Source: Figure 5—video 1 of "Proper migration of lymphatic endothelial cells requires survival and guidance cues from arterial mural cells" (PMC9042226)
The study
The authors film lymphatic endothelial cells (LECs) in the trunk of living, anaesthetised zebrafish embryos, and test what neighbouring cells, chemokine signalling and Vegfc signalling do in their migration.

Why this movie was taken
It is the no-heat-shock control in a set of three. The embryo carries a heat-shock-inducible transgene for soluble Flt4 (Vegfr3), which traps Vegfc; here it was kept in E3 water without heat shock or drug. The companion movies show heat-shocked embryos, without and with the Cxcr4 inhibitor AMD3100. lyve1b:DsRed2 labels lymphatics and veins; flt1:GFP (also called flt1:YFP in the paper) labels arteries. The colours are not stated for this file; from the other figures, grey/white is probably lyve1b and magenta flt1. Single panel, confocal time-lapse projection. Imaging starts at 60 hours post fertilization by the caption, 62 by the text. The printed clock runs from 00:00:00 to 12:09:29, read as h:min:s. Scale bar 50 µm.

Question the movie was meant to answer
How do the lyve1b-labelled cells behave relative to the flt1-labelled vessel over about 12 h when soluble Flt4 is not induced?

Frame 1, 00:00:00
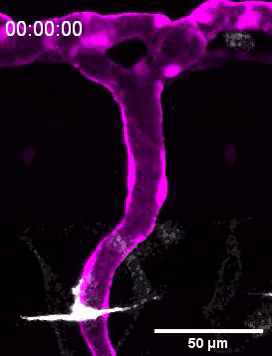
Lymphatic endothelial cells (LECs) in the zebrafish trunk arise from the cardinal vein, gather at the horizontal myoseptum as parachordal cells, then spread up and down along intersegmental vessels, mostly arterial ones, to build the lymphatic network. Other work shows that LECs sense Vegfc through Flt4, which supports their survival and migration, and Cxcl12 through Cxcr4, which helps guide them along arteries; arterial endothelium and mural cells are candidate sources of these cues. Mural cells are unlabelled here. Soluble Flt4 would trap Vegfc, but without heat shock it should stay off, so this embryo shows migration with Vegfc available.

The artery is already built: its flt1-positive endothelium surrounds an open lumen and joins the dorsal longitudinal vessel above. A strongly lyve1b-positive LEC, or possibly more than one, sits against it at what is probably the myoseptum. It stretches about 65 µm across the artery in two thin arms, while a short process of roughly 15 µm points dorsally along the arterial wall. The LEC is thus probably switching from spreading along the myoseptum to climbing the artery, though one frame cannot show direction. No LEC yet accompanies the upper artery. The faint speckles nearby are probably autofluorescence or weak background.

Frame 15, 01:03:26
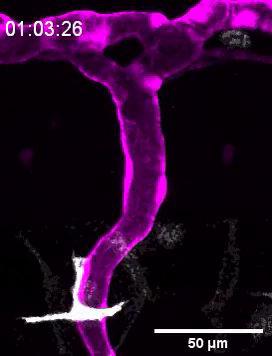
The LEC is now climbing the artery, so the dorsal direction suspected earlier is confirmed. Its process along the arterial wall has lengthened by roughly 10 µm in the hour, at a fairly even pace, while its base stays at the probable myoseptum. The cell is therefore extending rather than moving as a whole. The tip has widened and carries a fine spike, probably an actin-driven leading edge sampling its surroundings.

The thin end of one myoseptal arm withdrew within the first half hour, leaving a shorter, blunter arm; the opposite arm shortened, then re-extended. The cell may be moving membrane and contractile effort toward the climbing front, though such arms also probe and retract routinely. Close contact with the arterial wall fits local guidance, with Vegfc perhaps sustaining protrusion, but the frames show neither signal.

The artery keeps its shape; one bright flt1-positive bulge, probably an endothelial cell body, shifted toward it at the dorsal junction.

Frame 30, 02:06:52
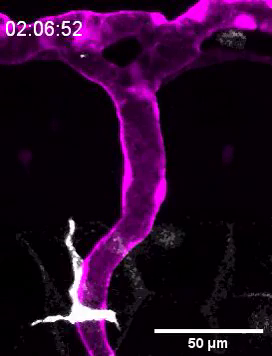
The LEC is still climbing, but its leading process no longer follows the arterial wall all the way. The artery bends obliquely above the myoseptum, while the process runs straight dorsally, leaving its tip roughly 17 µm from the wall in projection. Growth was uneven: about 3 µm in the first half hour, then about 12 µm in the second. The widened front first split its contacts, with one corner on the artery and one free spike; the free side then became a thin, wavy extension while the lower process stayed against the wall.

This qualifies my earlier inference from close contact: continuous touch with flt1-positive endothelium is not needed for protrusion. The tip may be exploring, or following diffusible cues or unlabelled matrix or cells.

The base remains anchored. One myoseptal arm withdrew about 4 µm, while the other forked, then kept a ventrally turned end, consistent with continued probing. At the dorsal junction, the flt1-positive bulge flattened into the artery.

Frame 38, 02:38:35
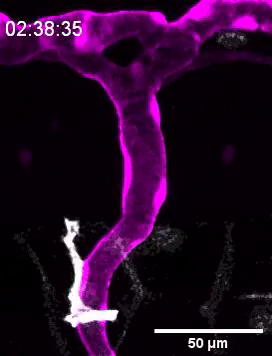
The LEC has paused its dorsal advance and is consolidating what it extended. Its tip is at the same height as half an hour ago and still off the arterial wall, but the thin, wavy extension has thickened and its end has spread to about 6 µm and forked around a small gap. Such a front is probably sampling directions before it commits, while cytoplasm fills the process behind it.

The bigger change is at the myoseptum, where the longer arm withdrew by about 15 µm to a stub beside the artery and the opposite arm lost its ventrally turned end. This strengthens the idea that the cell is shifting membrane toward the climbing side, though retraction and thickening within one interval do not prove transfer. A narrow cleft now partly separates the process from the crossbar, so the base may be thinning, or two closely apposed cells may be starting to resolve.

The artery keeps its course; a flt1-positive bulge now sits in its upper wall, possibly the endothelial cell body from the dorsal junction moving ventrally.

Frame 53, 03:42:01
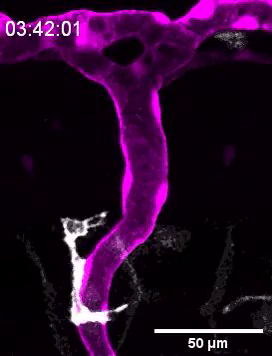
The LEC has changed direction rather than gained height: its climbing tip rose only about 2 µm, but it now reaches back toward the artery. In the first half hour the front filled in while a side branch grew about 7 µm away from the artery; by the end that branch had gone, and a thin one of about 10 µm pointed toward the arterial bend, still about 7 µm short in projection. This fits selection among competing protrusions, perhaps by an arterial or mural-cell cue, although random probing could look the same.

The myoseptal arm first shrank to the arterial wall, then shot out again by about 12 µm as a slender process. This weakens my idea of a steady shift of membrane toward the climb. The cleft at the base has closed, but a small slit remains at the foot of the climbing process, so the question of one or two cells is still open.

In the neighbouring tissue, another thin lyve1b-positive process, probably a second LEC, advanced about 7 µm along the myoseptum toward this one in the second half hour. They remain about 44 µm apart, and a future connection is only a guess.

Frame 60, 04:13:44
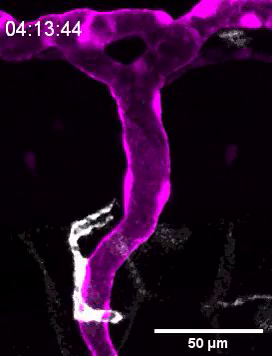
The LEC is committing to its turn: the front now extends almost entirely toward the artery, while its outer corner, facing away, has withdrawn by about 4 µm. The branch aimed at the arterial bend has advanced roughly 6 µm obliquely dorsally and become two parallel prongs, with a faint spike leaving only about 4 to 5 µm to the wall in projection. The prongs could be separate protrusions or the bright edges of one thin sheet. This persistence favours a local attractive or adhesive cue over purely random probing, though it does not identify Cxcl12, Vegfc or a mural cell.

At the myoseptum, the slender arm has shortened by about 3 µm and filled out into a blunt, thick end, so the cell still maintains both fronts.

The probable second LEC has extended only about 3 µm further along the myoseptum. With this LEC's arm drawing back by about as much, the gap stays near 44 µm, so the neighbour's last advance has not become a steady approach. The artery holds its shape, so the turn comes from LEC activity rather than vessel remodelling.

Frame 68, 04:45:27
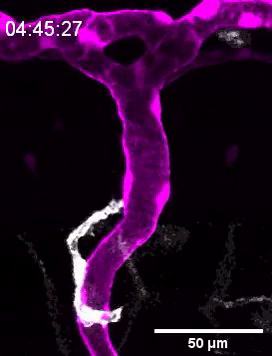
The LEC has regained the artery: its turned front advanced about 5 µm and now meets the flt1-positive wall just above the bend, at least in projection. The two prongs have become one thicker process, with only a faint spur where the lower one lay. Either the cell withdrew the losing prong or a thin sheet folded into a single strand. Persistence, contact and then consolidation suggest that the tip is gaining adhesion, perhaps to arterial endothelium, its matrix or an unlabelled mural cell, although touch alone does not identify the guiding cue.

The LEC now bridges the bend, leaving a gap between two sites of arterial contact. Its off-wall excursion was therefore temporary, which supports the artery as a preferred route without requiring continuous contact.

At the myoseptum, the cell's arm kept its length but its blunt end became a dorsally angled point, so probing continues there. The probable second LEC's faint tip crept about 2 µm closer, to a gap of roughly 42 µm, a change small enough to be probing too.

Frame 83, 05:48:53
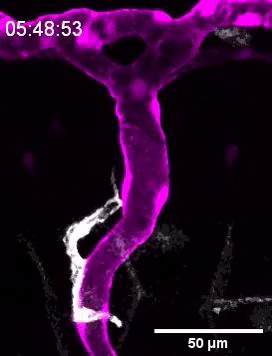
The LEC has resumed its climb after first securing its contact with the artery. For the first half hour the tip stayed on the wall without gaining height; in the second, it sent a thin spike about 13 µm dorsally, roughly parallel to the flt1-positive wall but a few micrometres off it. This is probably an exploratory filopodium, and its direction supports the artery as the preferred route, though it does not identify the cue.

Behind the tip, the cell's elbow first spread outward with a small spur, then drew in and filled to a thick, bright mass, while parts of the process below became fainter. At the myoseptum, the crossbar opened around a gap as its arm reached about 4 µm further, then thinned to a narrow neck with a blunt, ventrally turned end. Together these changes revive the idea that cell content is shifting toward the climb, possibly including the nucleus, which is unlabelled. The base has not detached.

The probable second LEC came no closer.

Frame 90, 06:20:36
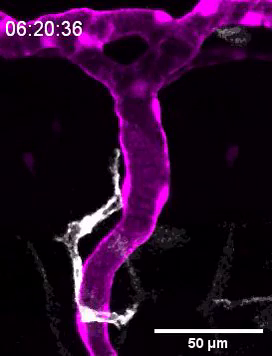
The LEC is turning its exploratory spike into a sturdier leading process. The tip has climbed about 9 µm further, still within a few micrometres of the arterial wall, and the part behind it has thickened and brightened. The earlier filopodium therefore persisted, and cytoplasm has probably filled in behind it.

The body appears to be following. The brightest, thickest mass has moved from the elbow into the oblique segment leading to the artery, while the elbow has become thin and patchy and the process below has narrowed. This strengthens the idea that cell content, perhaps including the unlabelled nucleus, is advancing around the corner. A spur of about 5 µm at the elbow, pointing away from the artery, could be new probing or a tether left by the shrinking corner.

The cell is not simply abandoning the myoseptum: its arm there reaches about 7 µm further out and now turns dorsally. That growth, rather than any advance by the probable second LEC, narrows their gap to about 35 µm.

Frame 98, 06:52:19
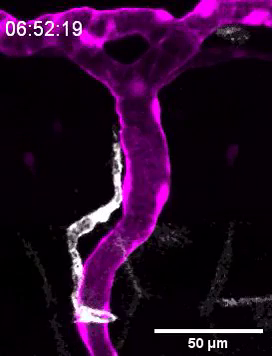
The LEC is now climbing at the front while pulling in its side projections, as a cell moving in one direction would. A faint spike carries its tip about 10 µm further dorsally, within 2 to 3 µm of the arterial wall, and the process behind it has thickened and brightened. This repeats the earlier sequence of a thin probe followed by filling, probably with cytoplasm.

The thick, bright mass has slid about 6 µm along the oblique segment toward the artery, leaving the elbow dimmer and the process below narrow and patchy. This further supports forward movement of the cell body, although the nucleus is unlabelled. The elbow spur has gone, so it was short-lived, whether probe or tether.

At the myoseptum, the arm has withdrawn by about 9 µm to the arterial edge, so its last extension was transient. The crossbar remains bright around a slit-like gap, and the base still holds. With the probable second LEC also slightly back, their gap has widened to about 47 µm.

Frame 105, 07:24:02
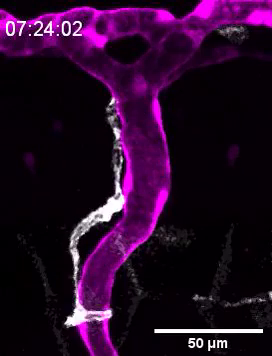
The LEC has climbed almost the full height of the artery: its tip advanced about 12 µm and now touches the wall, in projection, just below the dorsal junction. Behind it the front has spread to about 5 µm and become patchy, while the process further down has dimmed. The cell has probably stretched a limited amount of cytoplasm over a longer process, rather than filling it at once as before.

The thick, bright mass has moved another 4 to 5 µm along the oblique segment to the arterial wall. Behind it the elbow has rounded and the process below has thinned to a strand about 2 µm wide, as expected if the base is being left as a tether under tension.

Yet the base stays bright and has grown a blunt process of about 4 µm, away from the crossbar. It may be an active rear, or a second cell joined by the strand.

The probable second LEC has advanced about 11 µm along the myoseptum, narrowing the gap to roughly 38 µm, within its earlier back-and-forth range.

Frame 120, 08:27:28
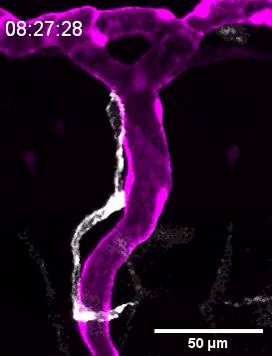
The LEC has slowed near the dorsal junction and is broadening its front there instead of running on. Its tip gained only 2 to 3 µm in the hour, while the front opened into a loop about 9 µm wide in the first half hour and roughly 8 µm wide by the end, with one side along the arterial wall. Its dim interior still carries faint lyve1b signal, so it is more likely a thin sheet with thick edges than two strands around an empty gap, although a nucleus excluding the reporter could look similar. A sheet would fit a leading edge testing directions where the artery branches.

The bright mass has compacted against the arterial wall without climbing further. Below it, the strand first became thicker and patchy, then evened out to about 3 µm, so my reading of a thinning rear tether was premature: the cell, or a second cell, has refilled this link.

The base also switched sides. The crossbar thinned while a fine spike emerged, then the blunt opposite process withdrew as the crossbar refilled and reached about 12 µm further out. Such reversal suggests competing protrusions sharing membrane and cytoskeleton. The probable second LEC withdrew about 14 µm, so their gap stays near 40 µm.

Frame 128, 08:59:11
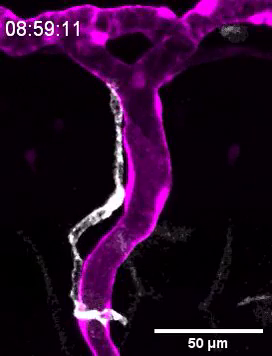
The LEC has reached the dorsal junction and starts along one of its arterial branches. Its tip gained about 4 µm and now angles outward along the curving wall. The loop behind it narrowed and partly closed, so the front probably chose a path after broadening, which again supports the artery as its route without identifying the cue.

The bright mass lengthened and shifted about 2 to 3 µm up the arterial wall, tapering smoothly into the climbing process, as if the cell body is rounding the corner.

Behind it, the elbow sharpened and the link just below pinched to under 2 µm, while the segment nearer the base stayed wider, patchy and edged with small spikes. The refilling I noted was therefore short-lived here. The neck could be a stretched tail or the border between two cells beginning to part; it remains unbroken.

The base stays bright, but its arm lost about 5 µm and its end turned from dorsal to ventral. The probable second LEC also withdrew about 6 µm, widening their gap to roughly 50 µm.

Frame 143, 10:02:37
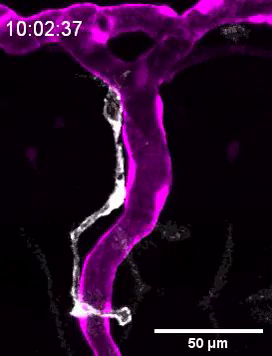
The LEC is testing routes at the dorsal junction rather than committing to the branch I thought it had chosen. Its front broadened from about 5 to 8 µm around a dim interior, probably a thin sheet with thick edges. Faint extensions appeared over the junction in the first half hour; by the end, one reaches about 15 µm outward beneath the arterial branch, while a separate faint patch lies over the junction. These are probably filopodia sampling several surfaces.

Behind the front, the climbing process first brightened, then became uneven with a bright patch just below the sheet, so content may be moving forward. The bright mass barely climbed, but the oblique segment behind it narrowed.

The pinched neck refilled, then evened into a taut strand of about 2 µm, which weakens the case for two cells parting there.

At the myoseptum, the arm withdrew about 7 µm, then re-extended about 9 µm as a thin stalk with a spread end, so the base still probes. The probable second LEC withdrew a further 5 to 6 µm in the first half hour and then faded, its tip no longer reliably placed; any meeting along the myoseptum has become less likely.

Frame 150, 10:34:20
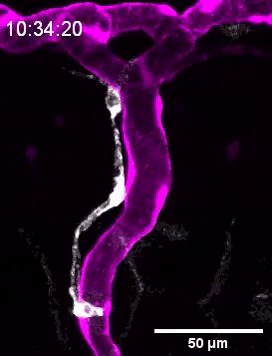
The LEC is still exploring both routes at the dorsal junction, now with longer probes. The fine extension beneath the outward arterial branch has grown about 6 to 7 µm, to roughly 22 µm, and the faint patch over the junction has become a dotted line reaching about 16 µm dorsally. Both are probably filopodia. Behind them the bright patch below the sheet has moved up by about 7 µm, leaving a smaller dim interior, so the front is now a compact body about 7 µm wide. The process beneath it has pinched to under 2 µm and dimmed. The total lyve1b signal at the front did not rise, so this is compaction rather than a large forward shift. The front body and the bright mass at the bend now look like two beads on a string: two pools of cytoplasm in one stretched cell, or the bodies of two cells in line.

The bright mass at the bend rose about 3 µm along the arterial wall. Behind it, the sharp elbow became a smooth curve nearer the artery, probably because a corner adhesion released. The link below is wider and patchy again, so its taut state was brief.

At the myoseptum, the arm and its spread end withdrew about 12 µm into a thick, bright base on the artery, with a small dorsal knob. This fits retraction of membrane into the base, but gives no sign of detachment.

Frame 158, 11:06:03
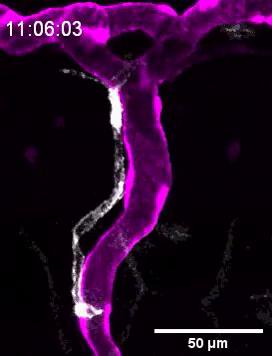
The LEC has moved much of its bulk to its leading end: a solid bright mass about 20 µm long now fills the front below the dorsal junction, while the thick mass at the arterial bend has dispersed. Lyve1b signal rose by roughly half in the front as the stretch around the bend lost nearly 40%, so content has shifted forward within half an hour. A compact bright body already sat at the front, however, so the bend mass need not have travelled the nearly 40 µm between the two sites intact; its cytoplasm may have streamed forward to join what was there. The nucleus could have been pulled forward too, once the front had gripped, as in other cells that extend first and translocate later, but it is unlabelled.

The two probes at the junction persist without clear lengthening, so the route is still open.

Behind the mass, the process is dim but not thin: it widened to 4 to 5 µm, with paired edges in places, like a flattened sheet or perhaps two strands. The elbow is angular again, so the release I inferred was not lasting. The base is smaller and has lost its knob, yet remains attached; as it shrank, the link above it brightened, so the rear may be passing content upward as well.

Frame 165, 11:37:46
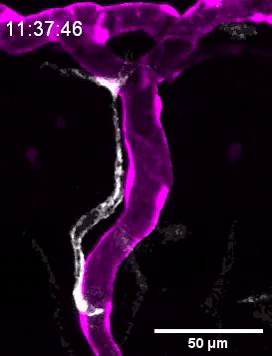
The LEC has chosen a route: its bulk is rounding the dorsal junction onto the outward arterial branch. The thick, bright mass has left the upright wall, its trailing end rising about 15 µm, and become a wedge pointing along the underside of the branch. The probe ahead of it grew about 10 µm, to roughly 35 µm, while the dorsal probe mostly faded, leaving a short stub. Reinforcing one protrusion as its rival weakens suggests local adhesion or guidance selected the path, though chance persistence is possible.

The process just behind the wedge thinned to about 2 µm, as expected if content moved forward, but it brightened lower down.

The base is also moving for the first time: its bright mass has stretched roughly 10 to 15 µm up the artery while the crossbar thinned. This could be the rear starting to follow, or a second LEC body beginning to climb, which revives the two-cell reading. The link remains unbroken.

The process of the probable neighbouring LEC is visible again, some 60 µm away.

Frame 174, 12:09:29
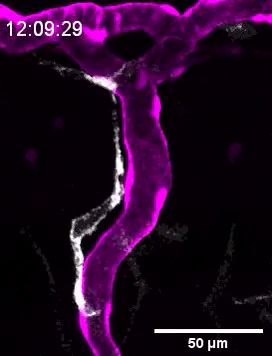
The LEC is moving its bulk fully onto the outward arterial branch. The wedge has become a long, bright body along the branch's underside, with its front about 5 µm further out. The rival dorsal probe, which I thought was losing, has regrown about 5 µm and thickened, so the route is favoured but not exclusive.

Behind this body, the link has thinned to a dotted strand with a dark gap of a few micrometres, the first apparent break. Below it, a new bright swelling about 10 µm long sits against the artery, and the crossbar at the base has thinned further as the process above filled. This strengthens the two-cell reading, with a leader pulling away from a climbing follower, though one stretched cell with a tether too faint to detect would look similar.

Over 12 h without heat shock, lyve1b-positive cells thus climbed the artery with only temporary detours. This fits Vegfc availability, but only the companion movies can test dependence on it.

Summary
Trunk LECs use arteries as routes from the horizontal myoseptum (PMC6397306). Other work shows that Vegfc acting through Flt4 supports their migration, while Cxcl12 acting through Cxcr4 helps guide them. Here a lyve1b-positive LEC, or closely joined pair, began across the artery at the probable myoseptum and sent a process dorsally. By 02:06 this process had left the arterial wall where the artery bends. A side branch turned back from 03:42 and met the wall at 04:45. From 05:48 fine spikes led the climb and then thickened, and the tip neared the dorsal junction by 07:24. It broadened and tested routes there from about 07:55 to 10:34, while a second bright body formed at the front. By 11:06 the bright mass at the bend had dispersed and the front had filled; by 12:09 the front body lay on one arterial branch, the link behind it seemed to break, and a rival probe persisted. The myoseptal arms repeatedly extended and withdrew until the base, too, stretched upward after 11:06. The artery kept its overall course, so LEC activity drove the change.

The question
Without induced soluble Flt4, the lyve1b-labelled LEC migrates dorsally along the flt1-labelled artery. Its tip climbs about 83 µm by 07:24 and about 90 µm, to the junction, by 08:59, then follows an arterial branch. The frames at 00:00, 07:24, 08:59 and 12:09 show this; 03:42 shows a detour that was later corrected, so contact is preferred but not continuous. The movie answers the descriptive question clearly for one artery in one embryo. The companion movies contrast with it: in the heat-shocked embryo the LEC on the artery shortened from about 45 to 17 µm over 12 h without climbing, and with AMD3100 as well the part on the artery retracted and broke into fragments between about 7 and 9 h, probably dying, while the part along the myoseptum remained. This fits a need for Vegfc, and perhaps Cxcr4 signalling, in LEC migration or survival. It is one embryo per condition with different starting shapes, and none shows Vegfc, Cxcl12 or mural cells; counts across embryos and a heat-shock control lacking the transgene are needed.

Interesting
1. The LEC extends first and moves its bulk later. The mass at the bend crept for hours, then dispersed between 10:34 and 11:06 as the front filled. That content shifted is fairly sure; that the nucleus jumped is not. In another control movie of this study with labelled nuclei, the leading nucleus does trail the tip and advances in jumps, but it lies where lyve1b signal is dimmer than behind, so brightness is a poor guide to the nucleus. The same nuclear reporter on this artery, with faster imaging and myosin inhibition, would test it.

2. A second LEC may follow the first. The two bright bodies at 10:34, the late gap behind the leader and the bright mass rising from the base suggest this, and in the nuclear-label movie further nuclei do occupy the same route behind the leader. I am still unsure, because one stretched cell with a faint tether fits too. Mosaic or photoconverted labelling would count the cells; ablating the leader would test whether the follower depends on it.

3. The LEC bypassed the arterial bend and often ran a few micrometres from the wall. Unlabelled mural cells, matrix or diffusible cues might bridge that space. The gap, up to about 16 µm, is clear in projection; its cause is speculative. A pdgfrb reporter and optical sections, then mural cell ablation, would test this.

